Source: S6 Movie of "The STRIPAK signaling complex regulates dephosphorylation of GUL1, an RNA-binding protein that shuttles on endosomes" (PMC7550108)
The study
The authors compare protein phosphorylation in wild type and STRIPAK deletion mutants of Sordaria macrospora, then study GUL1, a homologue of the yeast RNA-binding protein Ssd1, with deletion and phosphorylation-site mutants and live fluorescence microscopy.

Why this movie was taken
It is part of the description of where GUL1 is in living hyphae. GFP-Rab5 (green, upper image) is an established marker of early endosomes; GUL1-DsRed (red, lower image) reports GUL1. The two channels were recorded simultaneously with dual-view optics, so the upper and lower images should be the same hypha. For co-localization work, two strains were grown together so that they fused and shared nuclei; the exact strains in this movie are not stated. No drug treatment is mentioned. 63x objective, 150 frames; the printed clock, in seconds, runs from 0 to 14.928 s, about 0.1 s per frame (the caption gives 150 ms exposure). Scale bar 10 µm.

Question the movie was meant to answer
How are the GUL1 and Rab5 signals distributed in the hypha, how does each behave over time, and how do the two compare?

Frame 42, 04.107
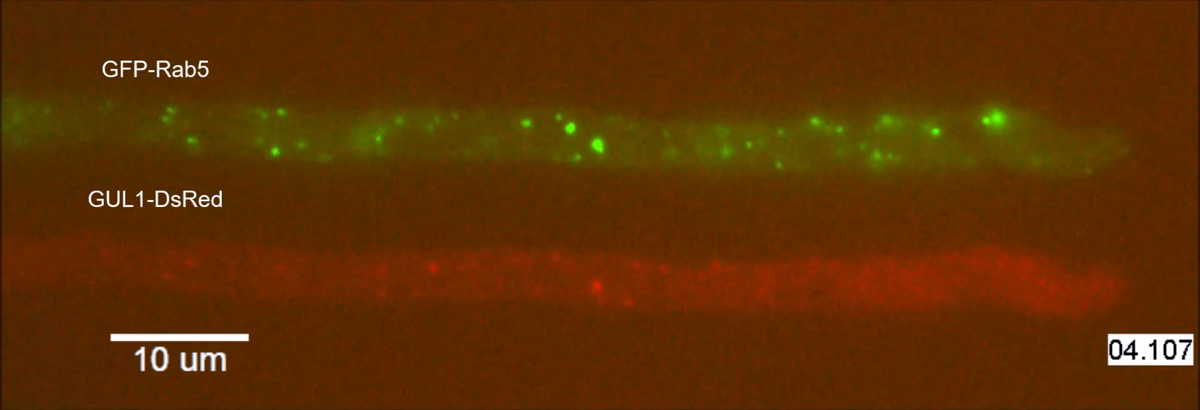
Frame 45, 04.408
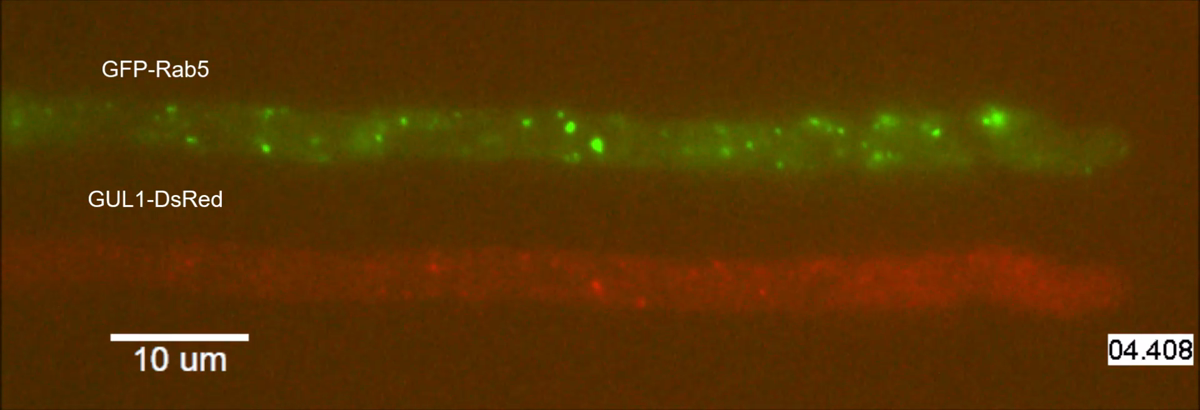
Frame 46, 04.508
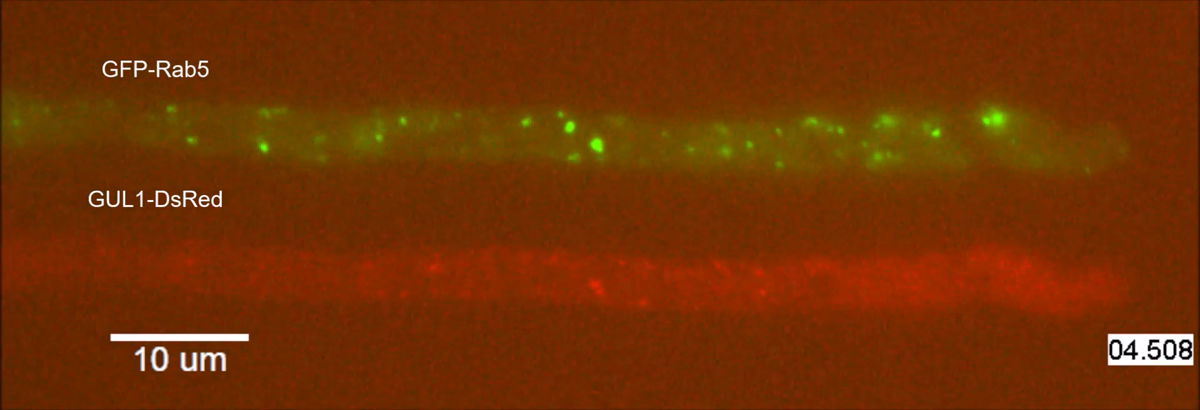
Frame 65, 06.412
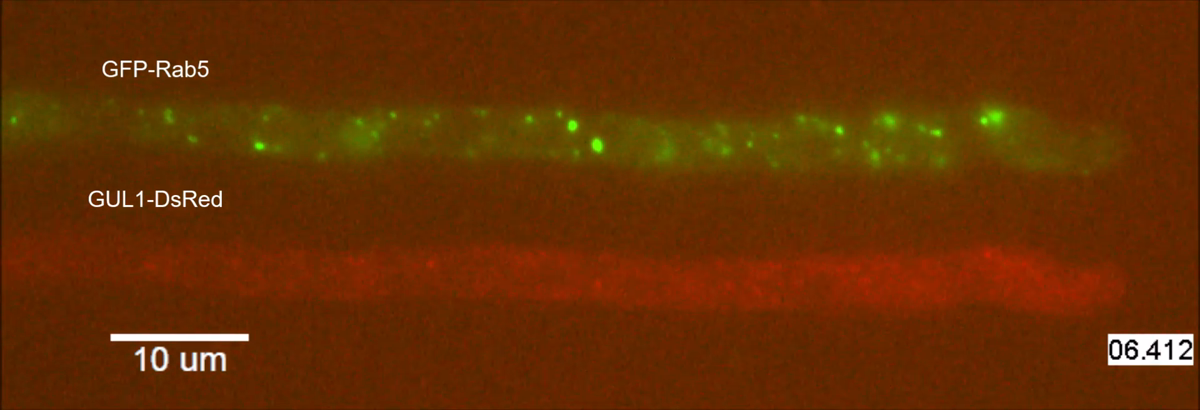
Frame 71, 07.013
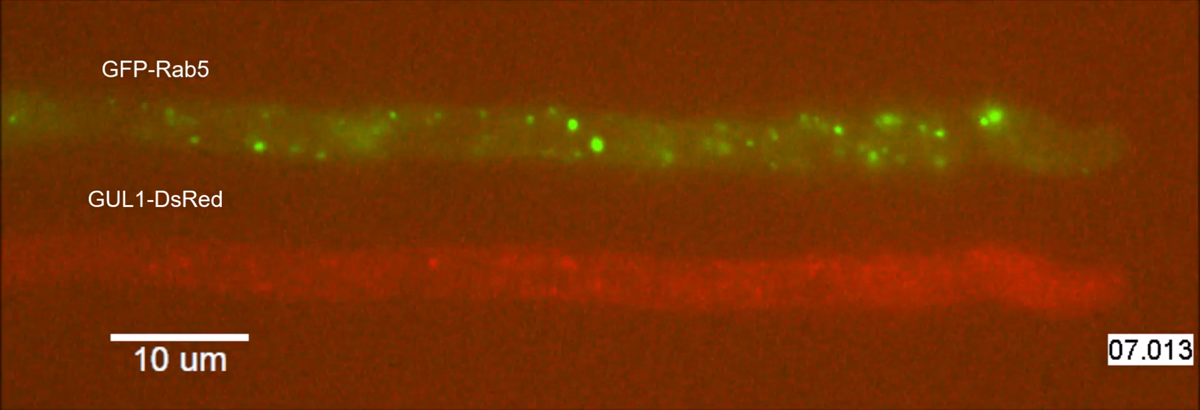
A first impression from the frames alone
Part of the GUL1 at a parked Rab5-bright endosome leaves by a directed run while the endosome and its Rab5 stay. Seen: the GUL1 punctum matching the large endosome is stable for seconds and elongates rearward near frames 46-47. One part then moves about 3 µm away at motor-like speed, and the remaining GUL1 drops below half while Rab5 stays bright. GUL1 rises again later (frames 90-98). Most equally bright endosomes carry little GUL1, so bleed-through is unlikely. Established: in Ustilago, mRNPs ride moving early endosomes. Inference: a static endosome could be a transfer or loading station where GUL1 particles dock and leave, as distinct from simple riding. Alternative: an unrelated particle passed within the resolution limit.

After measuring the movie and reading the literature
RNA-binding protein leaves a parked endosome once
In one event in one fungal hypha, a clump of the RNA-binding protein GUL1 lying on a motionless Rab5-marked endosome lost about two thirds or more of its signal within about a second while part of it ran off at motor speed, and the endosome stayed where it was with its Rab5 signal.

This rests on one event in one hypha. GUL1 is thought to travel on early endosomes; here the two part company. A large Rab5 endosome hardly moves, and for more than two seconds a GUL1 spot lies on it, within about two pixels after registration. Between frames 46 and 48 the spot splits and one part runs rearward about 3 µm at 2.6 µm/s, close to the paper's 2.5 µm/s. GUL1 left behind falls from 3.7 to about 1.0 times cytoplasm, while Rab5 there stays at 6.1-6.2 and keeps its size. The fall of 3.03 exceeds every fall at 275 random places in the hypha, maximum 1.50. The observation stands.

What it means is much less certain. Contact, mRNA content and motor dependence of this run could not be tested. Of 19 stationary Rab5 spots only this one held clear GUL1, so the other 18 offer no repeat, and chance overlap with a separate GUL1 clump remains possible. The mass test was half met: about 250 units lost, 88-166 on the run. The neighbourhood as a whole loses nothing measurable up to frame 53, consistent with signal moving rather than bleaching, but later frames drift. The loss starts slightly before the run is resolved, and a small rise persists on the tipward-lower side. GUL1 later recovers, yet the steps when runs arrive are no larger than ordinary fluctuation, so refilling by arrivals is not shown. The run carries about one sixth of the Rab5 excess of one moving vesicle, small but consistent, so a dim endosomal carrier budding away is not excluded. The listed double-labelled strain drives GUL1 from the gpd promoter, so an expression-related clump is another caution.

No other supplied movie can test the Rab5 part: S7 is the same recording. In S9 one GUL1-Pab1 punctum splits into opposite runs, a relative and not a repeat.

The paper does not describe the event in the passages read, but Fig 8A apparently plots this hypha mirrored, with the GUL1 line fading over an unbroken Rab5 line, and Fig 8B already gives about 50% co-localisation. S5 and S6 Figs show no Rab5. A 2025 review lists mRNP loading and unloading as open. What is new is the measured description of one departure, compatible with a holding site but not evidence for a transfer station. Many parked endosomes, fast 3D imaging and a tagged mRNA would decide.

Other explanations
1. GUL1 parked by chance on a track or other organelle above or below the endosome, and left by itself (about 18%). For: no other stationary Rab5 spot of 19 has clear GUL1, and the neighbouring endosome shares the drift, so co-drift proves little. Against: registration within about 2 px and GUL1 rising again at the same point.
2. An unrelated GUL1 particle passing through (about 10%). For: a faint tail on the lower tipward side in frames 42-47 and crossing tracks. Against: signal was steady before and low after; no incoming tipward track in frames 30-46; the tipward-lower signal does not peak before the rearward one.
3. Focus, bleaching or display scaling (about 5%). Against: Rab5 size and level unchanged, neighbourhood sum unchanged to frame 53, ratios within frames.
4. A dim Rab5 vesicle or tubule budded off with GUL1 (a version of the main reading, not excluded). For: green excess 0.25±0.05 on this run and 0.15±0.05 on another GUL1 run. It would make this ordinary endosomal riding.
5. Channels out of step: rejected. Bleed-through: rejected, red falls while green is flat.

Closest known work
Nearest, opened: PMC7550108 itself. Same: movie, GUL1 and Rab5, runs with and without Rab5, and the event plotted in Fig 8A. Left as new: describing and measuring that GUL1 falls at a Rab5 spot that stays, as a run leaves (1 event).
PMC12852828 (opened, passages): 2025 review; Ssd1p/GUL1 and Pab1 shuttle on endosomes; how mRNPs are loaded and unloaded from vesicles is listed as open.
PMC4466420 (opened, passages): Ustilago Upa1 links mRNPs to moving endosomes; static signals scored as a class; no partial departure described in the passages read.
PMC10512220 (opened, passages): Neurospora GUL-1 aggregates and microtubule trafficking; ER association under stress; no Rab5 exchange.
Abstracts in search only: PMC6890474 and PMC6333918 (RNA granules hitchhike on lysosomes; RNA granules associate with axonal endosomes), PMC9249222, PMC9882315.

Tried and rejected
Channel time shift, suggested by offset red and green tracks: rejected. First green tracking sat about 20 px off the endosome and was discarded, then refitted. First screen of stationary Rab5 spots included the printed labels and scale bar; repeated without them. Delivery by arriving runs, in my earlier version offered as a fit: not supported by step size. A second GUL1 loss at frames 138-148: not used, Rab5 dims too, 6.9 to 4.7. Neighbourhood sum after frame 54 falls to -697 and then -1127, which does not show conservation; it is drift-prone and was used only to frame 53. Checks returned nothing; the second half of a check failed and was rerun as a check.

